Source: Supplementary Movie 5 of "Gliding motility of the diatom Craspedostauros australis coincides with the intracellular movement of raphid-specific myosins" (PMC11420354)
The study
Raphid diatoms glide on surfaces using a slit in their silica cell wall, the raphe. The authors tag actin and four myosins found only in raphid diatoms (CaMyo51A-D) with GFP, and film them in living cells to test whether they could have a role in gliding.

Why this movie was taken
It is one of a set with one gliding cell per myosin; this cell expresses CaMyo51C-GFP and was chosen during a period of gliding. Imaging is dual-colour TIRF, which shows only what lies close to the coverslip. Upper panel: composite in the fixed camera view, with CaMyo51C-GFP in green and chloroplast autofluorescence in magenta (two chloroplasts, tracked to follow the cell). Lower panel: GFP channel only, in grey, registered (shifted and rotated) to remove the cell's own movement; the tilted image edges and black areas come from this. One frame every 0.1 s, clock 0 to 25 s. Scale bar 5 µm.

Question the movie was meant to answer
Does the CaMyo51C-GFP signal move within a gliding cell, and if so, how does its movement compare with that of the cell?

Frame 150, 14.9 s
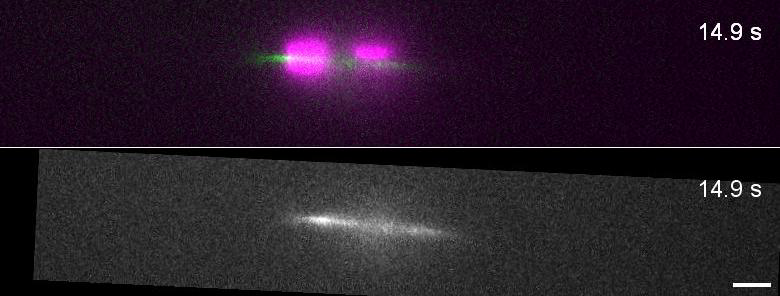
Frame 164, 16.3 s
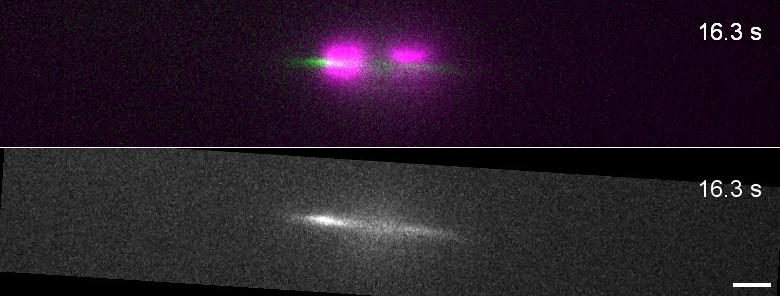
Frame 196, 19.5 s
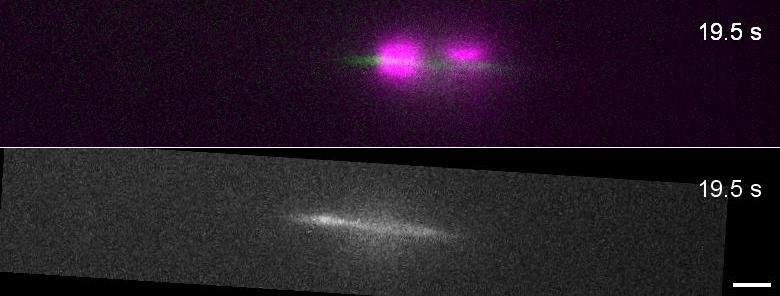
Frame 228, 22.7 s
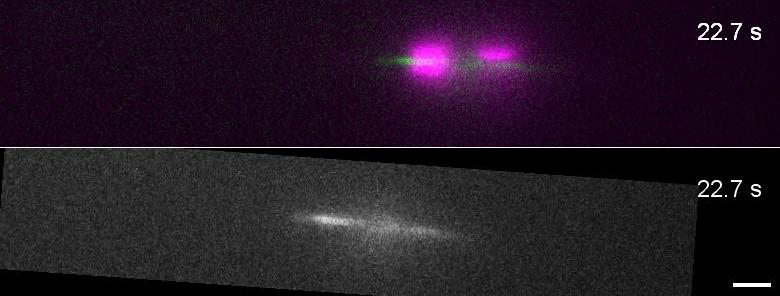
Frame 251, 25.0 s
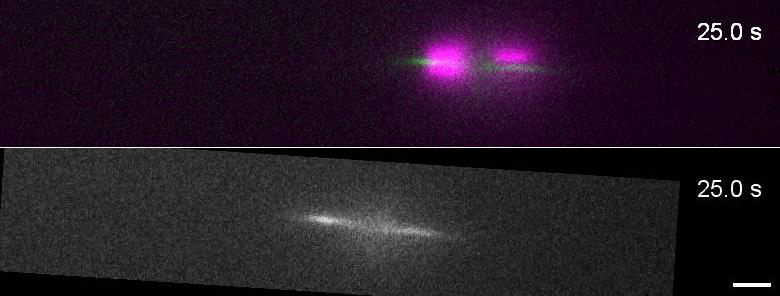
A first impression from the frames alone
A CaMyo51C patch moves rearward over the surface, outrunning the slow cell. Seen (notes, frame-by-frame): a faint patch shifts about 4 µm within the cell in 0.9 s while the cell advances about 1.4 µm, so it also moves rearward relative to the surface. The runs near 12-13 s and 17-18.6 s also exceed the cell's advance, especially as it slows. Established: a pattern of light or contact fixed to the surface can only appear to move at the cell's own speed. Inference: this is real transport, and movement of the motor is only loosely coupled to gliding, as if strands slip or are absent. It separates motor speed from gliding speed inside one cell. The patch is faint, so confidence is moderate.

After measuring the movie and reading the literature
Myosin patches run backward faster than diatom glides
In the front half of one gliding diatom, patches of a tagged motor protein move toward the rear about two to three times faster than the cell moves forward, which is real and is already a main result of the source paper.

No movie here has a uniform membrane marker, and none shows strands or force. The cause of any speed gap is therefore untested.

The first reader said that a faint CaMyo51C-GFP patch in the leading half slides about 4 µm rearward in 0.9 s while the cell advances 1.4 µm. It does: the patch moves 3.55 µm and the cell 1.37-1.39 µm between frames 208 and 217. A shear test gives 4.25 µm/s (3.25-6.5) against 1.54 for the cell, with the score at cell speed below the shuffled null. Alone this patch is not decisive: a planted surface-fixed patch was misread as at least 4.25 µm/s in 15% of trials, and a separate path test did not beat its null in any run. The weight lies in repetition. The other runs the reader named, and one more, are also faster, 4 of 4 in all. Across the movie 11 of 16 significant leading-half windows exceed the cell by more than 0.75 µm/s. The trailing half does not: 6 of 22. So the claim holds for the leading half of this one cell.

The main worry is optical, since GFP brightness changes with how the cell sits on the glass. Such patterns occur: GFP-actin patterns in the leading half follow cell speed (r = 0.89). Under the same test, fast windows number 1 of 19 there, 2 of 16 in its trailing half, and 1 of 15 in CaMyo51A. CaMyo51D repeats the effect, 18 of 24 leading windows; CaMyo51B and a reversing CaMyo51C cell are mixed. Each is a single cell, so a travelling tilt peculiar to this cell is unlikely but not excluded.

The best reading is motor clusters carried along the raphe actin faster than the cell glides. Loose coupling in the kinematic sense follows from that. Slip, stretch or missing strands is the reader's further step and remains inference, hence partly supported.

It is not new. Fig. 3c is this cell's kymograph, with the streak near 21 s. Fig. 4 plots myosin against cell velocity and gives CaMyo51C a ratio of -2.7 over 10 cells and 17 measurements. The text says myosin velocities always exceeded cell velocities and attributes the gap to mechanical compliance, through the membrane or the EPS strands; a reviewer discussed it. What remains is a second-by-second time course in one cell, which Fig. 4a implies and this noise level cannot establish.

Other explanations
1. Contact or illumination pattern fixed to the surface: 0.08 for the named patch, lower for the set. For: such patterns exist here; GFP-actin leading-half patterns follow cell speed (median 1.38 vs 1.53 µm/s, r = 0.89), 9 of 22 trailing windows in this movie equal cell speed, and planted surface-fixed patches are misread as fast in 15-30%. Against: score at cell speed below the null in frames 208-217; 4 of 4 runs fast; actin 1 of 19.
2. Travelling tilt or height change, any speed: 0.06. For: no uniform membrane marker exists; whole-cell dimming occurs. Against: fast windows nearly absent in the two control movies, though these are different cells.
3. Registration or chloroplast drift: 0.02. Against: central signal stays put; upper panel gives the same streaks.
4. Noise: 0.03 for the set. For: a check. Against: shuffled nulls.
5. Myosin transport unrelated to propulsion: 0.2, a subset of real transport, not separable here. Fig. 5 shows CaMyo51B starting, stopping and reversing with the cell, but a reviewer noted the driving role is not directly tested.

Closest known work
PMC11420354 (source paper, opened): same protein, same cell, same result, same explanation; it differs only in averaging streaks in regions of interest.
PMC13056149 (opened at search terms): same species; path curvature; cites the source for myosins working in both raphe branches; no myosin imaging in the passages read.
PMC3679542 (opened at search terms): Chlamydomonas gliding by IFT trains that pause on the surface; analogous coupling, different motor.
PMC10547550, PMC11962607, PMC13104615: search abstracts only, not opened.
What is left as new: nothing beyond a within-cell time course.

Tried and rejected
Leading half faster than trailing half as a rule: first test gave C 3.4 vs 2.5, D 2.75 vs 2.4, but B reversed, 2.6 vs 4.0 µm/s; second test B equal, 3.5 vs 3.5. Not general.
Patch slowing near the central nodule after frame 217: one faint patch.
Path-bootstrap: below its null for 4 of 4 runs; edge noise dominates; replaced by the trimmed shear test, and kept as evidence against.
Earlier statement that the actin movie shows only cell-speed patterns: too strong, because 3 of its 35 significant windows in both halves were faster and 15 slower or forward.

